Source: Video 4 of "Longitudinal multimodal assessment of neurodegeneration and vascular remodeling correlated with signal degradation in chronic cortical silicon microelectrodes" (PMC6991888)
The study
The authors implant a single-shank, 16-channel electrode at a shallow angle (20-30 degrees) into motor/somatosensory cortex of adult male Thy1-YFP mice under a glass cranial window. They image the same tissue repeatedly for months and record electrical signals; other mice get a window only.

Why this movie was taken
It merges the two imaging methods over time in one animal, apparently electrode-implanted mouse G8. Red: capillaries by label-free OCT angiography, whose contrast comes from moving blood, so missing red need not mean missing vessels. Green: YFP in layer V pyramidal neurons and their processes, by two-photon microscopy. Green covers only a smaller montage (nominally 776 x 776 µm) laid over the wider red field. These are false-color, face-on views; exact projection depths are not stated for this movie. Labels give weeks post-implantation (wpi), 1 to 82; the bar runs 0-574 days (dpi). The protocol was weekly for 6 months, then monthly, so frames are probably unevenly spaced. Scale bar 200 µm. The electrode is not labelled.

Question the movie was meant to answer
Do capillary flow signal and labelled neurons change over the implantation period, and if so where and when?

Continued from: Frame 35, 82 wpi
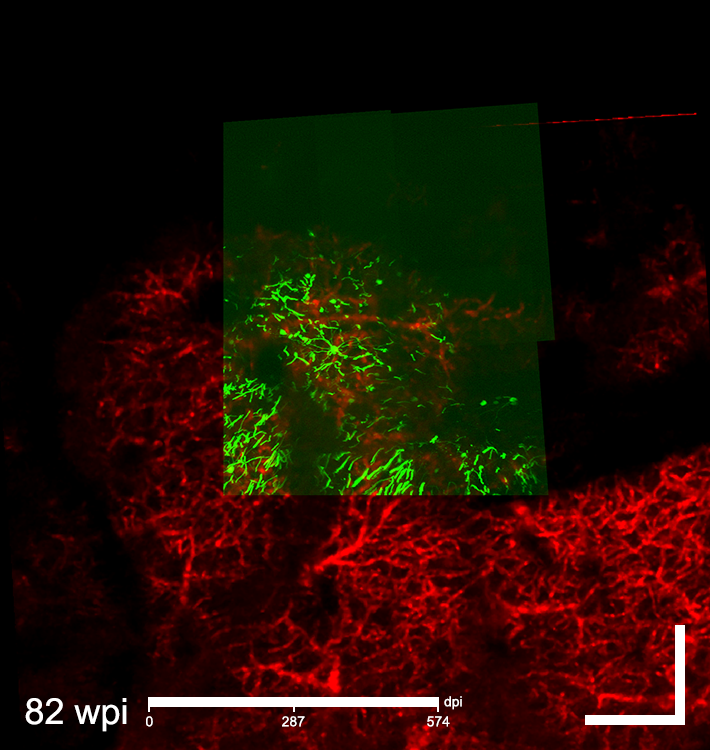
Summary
Layer V pyramidal neurons send apical dendrites toward the cortical surface through a capillary mesh that supplies oxygen and glucose. In the first frame, a few days after implantation, both fill most of the field around a shank that is already visible. Within the same labelled week, flow signal breaks up regionally and YFP thins; both largely return by 2 wpi, too fast for wholesale regrowth. From 4 to 25 wpi capillaries hold near the device and YFP beside it fluctuates, while the contacts slowly creep sideways. By 29 wpi a patch roughly 200 µm wide above the contacts loses both signals, and dendrites across the shank appear long and nearly parallel, because the tissue there probably shifted. The patch partly refills with flow signal at 33 wpi, but a black wedge returns along the device by 42. YFP rebounds by 42 wpi with familiar branches in place. From about 46 wpi both signals retreat from the upper margin, sharply above the shank by 75 wpi. At 82 wpi central neurons and the capillaries farther from the margin remain, so the late loss is regional and probably largely reflects bone or thickened meninges blocking the view.

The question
The movie answers partly. Flow and YFP signals clearly change, and their locations and times can be given: regional dimming within week 1 with recovery by 2 wpi; a local disturbance beside the shank at 29 wpi with partial reversal at 33; a black wedge along the device at 42 wpi, broader by 82; and loss spreading from the upper margin, clearest between 42 and 82 wpi. It does not establish how much tissue was lost. Neurites and capillaries that reappear in place show that some losses were temporary or hidden, and some OCT sessions, such as 14 and 75 wpi, probably sampled another depth. In a window-only mouse of the same study, flow signal also vanishes behind an edge creeping in from the window margin, so that part needs no electrode. The changes beside the shank at 29 wpi are local to the device, and permanent damage there remains possible. One implanted animal cannot say how typical this is.

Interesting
1. The device seems to move through the cortex. Its contact row shifts about 80 µm sideways between 3 and 37 wpi while a vascular landmark moves less than 20 µm, and dendrites on the side it approaches lengthen in view from about 20-25 to 40 µm at 29 wpi. In another implanted mouse of the study, capillaries look stretched beside the electrode late on. Fairly confident of the drift, moderately confident that it tilts the dendrites. Three-dimensional two-photon stacks tracing each dendrite to its soma, with measured shank position, would test this.

2. Two round dark spots, each about 70 µm wide, behave differently. One stays where the large curved vessel ends and capillaries converge, so it is probably a penetrating vessel; fairly confident. The other travels about 270 µm between 2 and 25 wpi, over capillaries and neurites that barely move and that reappear behind it. It must be a shadow from above the cortex; confident of that, but its source is unknown. Cross-sectional OCT above the spot would identify it.

3. A central neuron comes into view at 37 wpi and keeps many radiating processes to 82 wpi while nearby YFP becomes sparse. It may resist chronic stress, or simply lie under clearer tissue at a depth reached only later; low confidence in resistance. Repeated spine and calcium imaging, corrected for optical clarity and followed by histology, could decide.

